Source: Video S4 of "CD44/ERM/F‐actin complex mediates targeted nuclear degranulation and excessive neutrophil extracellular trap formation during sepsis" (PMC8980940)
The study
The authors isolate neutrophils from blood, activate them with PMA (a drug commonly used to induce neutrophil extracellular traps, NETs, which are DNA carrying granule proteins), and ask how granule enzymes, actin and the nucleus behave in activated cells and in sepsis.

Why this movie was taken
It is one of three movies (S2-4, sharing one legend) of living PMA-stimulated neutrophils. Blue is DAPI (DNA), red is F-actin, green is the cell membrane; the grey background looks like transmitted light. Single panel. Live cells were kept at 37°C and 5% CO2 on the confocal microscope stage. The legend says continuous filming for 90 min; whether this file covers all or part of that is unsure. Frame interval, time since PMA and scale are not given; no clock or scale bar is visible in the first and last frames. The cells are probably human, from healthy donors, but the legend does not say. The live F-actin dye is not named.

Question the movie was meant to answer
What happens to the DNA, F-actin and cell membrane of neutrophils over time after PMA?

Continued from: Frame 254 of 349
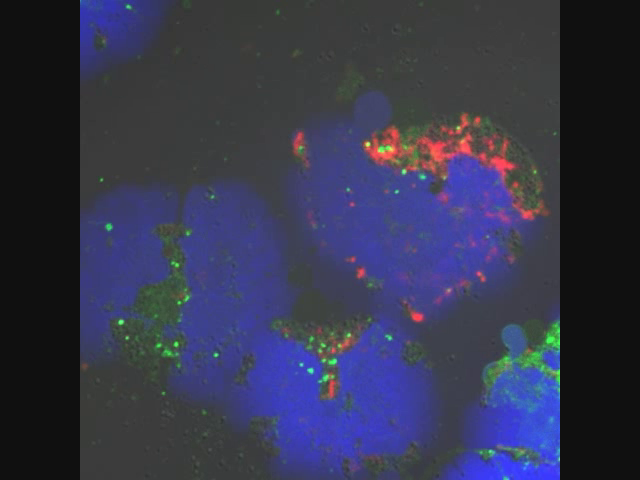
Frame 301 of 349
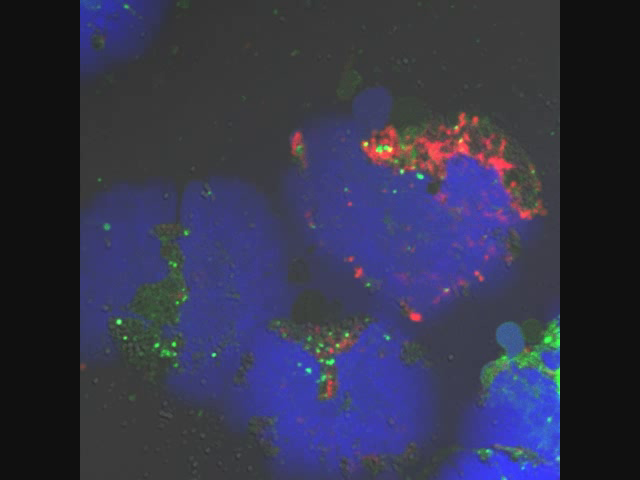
The neutrophils' chromatin resumes its slow outward swelling, and the gain again falls mainly where actin and packed cytoplasm do not confine it. After allowing for a small drift of the whole field, the largest cell's DNA lobe is slightly wider and taller, the membrane-rich cell's lobe has a fuller head, nearly a fifth larger, and its flank bulge stands farther out. The actin-poor cell's upper DNA edge also creeps outward. These gains build gradually without a jump, so the near-standstill of recent notes was probably swelling too slow to see over short intervals, not true balance.

The DAPI haze spreads at the same time. It thickens between the largest, wedge-bearing and membrane-rich cells, and it now fills the narrow space between the actin-poor and largest cells, while medium away from them stays dark. Above the wedge-bearing cell, the two DNA-poor blebs stand out more sharply against it. This is most simply DNA seeping out of the broad, unrimmed margins as a diffuse cloud, although swollen chromatin just above or below the focal plane could contribute. The actin remnants and wedge granules keep their spacing, so nothing visible in F-actin drives the expansion, and the rimmed lobes stay smooth.

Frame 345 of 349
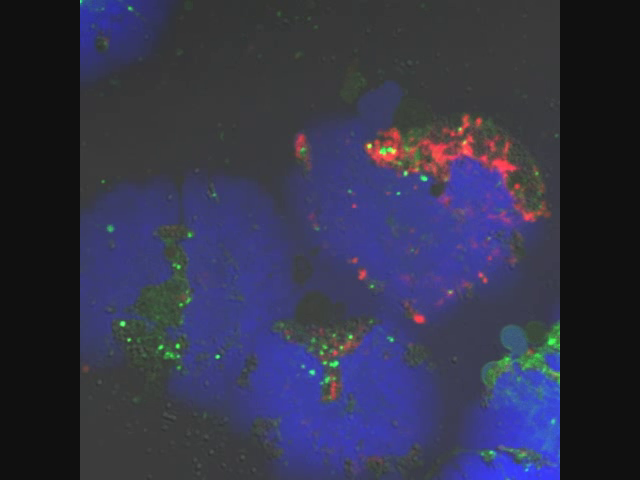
The membrane-rich neutrophil's DNA lobe now suddenly loses contents, the most abrupt event since filming began on these swollen cells. Late in the interval its DAPI drops by about a third from one picture to the next, and the lobe then looks slightly smaller. The DNA in the body of the same cell does not drop, and neighbouring granules stay sharp, so bleaching or a focus shift cannot explain it. The membrane-labelled rim remains. The bleb probably sprang a small breach and let dilute DNA escape, or drained back through its narrow neck; no escaping jet is visible to choose between them.

The largest cell's protrusion also loses its round shape. From early in the interval the DNA lobe beside the main actin bank tilts and stretches into an angular form with an uneven outer edge. A tense, sealed bleb would tend to stay round, so the enclosing membrane has probably slackened or breached there, leaving chromatin to hold together as a gel; a second bulge budding from its side could look similar. My earlier containment argument from smooth, round rims therefore no longer holds for this lobe.

The actin-poor cell's upper DNA edge creeps outward again, and the haze between the cells thickens slightly. F-actin remnants and trapped granules move only with whole-field drift, so actin still drives none of this visibly.

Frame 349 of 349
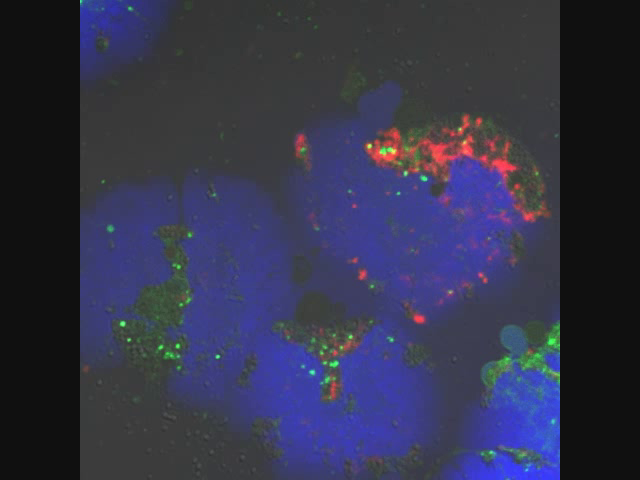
The neutrophils cannot be judged over these last frames, because they repeat one picture. The largest cell's DNA lobe is therefore left angular and uneven, and the membrane-rich cell's necked lobe is left pale inside its labelled rim, with no view of what either does next.

Over the movie, F-actin remnants and trapped granules stayed almost fixed, and the F-actin label faded by about a third without any new assembly, while loosened chromatin slowly pushed out where the cortex was missing. Bleaching may account for much of that fading. Actin was already fragmented at the start, so this file alone cannot show whether its loss came before decondensation, but visible actin remodelling did not accompany the later swelling. The DAPI haze that thickened between the cells, the torn membrane line on the actin-poor cell and the sudden emptying of the membrane-rich cell's lobe together suggest that DNA is escaping as a diffuse cloud. Strands are absent, and a marker for extracellular DNA would be needed to prove release.

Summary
PMA activates protein kinase C and the NADPH oxidase. In other studies, elastase then degrades F-actin [PMC4471680], and swelling chromatin breaks the nuclear envelope and plasma membrane [PMC6138659]. Filming catches these neutrophils late: at frame 1, F-actin is already reduced to a bank, a wedge and clumps, and DNA forms broad masses. DAPI jumps in all cells at frame 44, probably through acquisition or display, so growth is best judged afterwards.

From frame 44 to 349, DNA spreads slowly. The actin-poor cell's DNA edge advances fastest until about frame 100, as the membrane line over it breaks up. A lobe enlarges at the largest cell's actin gap and turns angular after frame 302; its small neighbour fades from about frame 128. On the membrane-rich cell, a DNA lobe grows more than sixfold in area by frame 326, then abruptly loses about a third of its DAPI by frame 332. Actin remnants and trapped granules barely move, so chromatin swelling, not actin contraction, is probably the driver.

Each picture is held for about six frames, giving some 59 pictures. Videos S2, S3 and S4 follow the same cells in turn. If together they span the stated 90 min, this is the last third and pictures are about 30 s apart.

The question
Largely answered. DNA expands outward throughout. F-actin remnants keep their places while their label fades by about a third, partly perhaps by bleaching; no reassembly is seen here. Membrane label persists as granules, blebs and rims, but domes fade and the actin-poor cell's outline tears (frames 62 to 92).

The order comes from the earlier recordings. In S3, the largest cell's DNA area roughly doubles inside a continuous cortex, which then breaks into clumps (S3 frames 150 to 240). So in that cell, cortical break-up follows much of the swelling, whereas work with other stimuli places actin disassembly first [PMC7502743].

DNA escape is likely but not proven. NETs can be diffuse clouds, and DAPI haze between the cells rises about fourfold from frame 68 to 344, while medium away from the cells stays dark. The broad DNA margins lack a membrane rim and pass beyond the actin clumps.

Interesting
First, DNA enters some protrusions but not others: the dome over the actin bank stays DNA-poor beside the growing lobe. Packed cytoplasm may block chromatin. I am moderately sure of the pattern, less of the cause. Test: 3D imaging, with actin depolymerised after decondensation.

Second, the membrane-rich cell's lobe empties between two pictures while DNA in the cell body does not change. I am confident of the sudden loss, less whether it breached or drained back. Test: faster z-stacks with a membrane-impermeant DNA dye.

Third, rounded blebs above the wedge-bearing cell, present since the earlier recordings, appear as dark shapes in the DAPI haze from about frame 176. They exclude DNA, so the haze is probably extracellular; out-of-focus light is the main alternative, and my confidence is moderate. Test: add DNase during filming and see whether the haze clears.

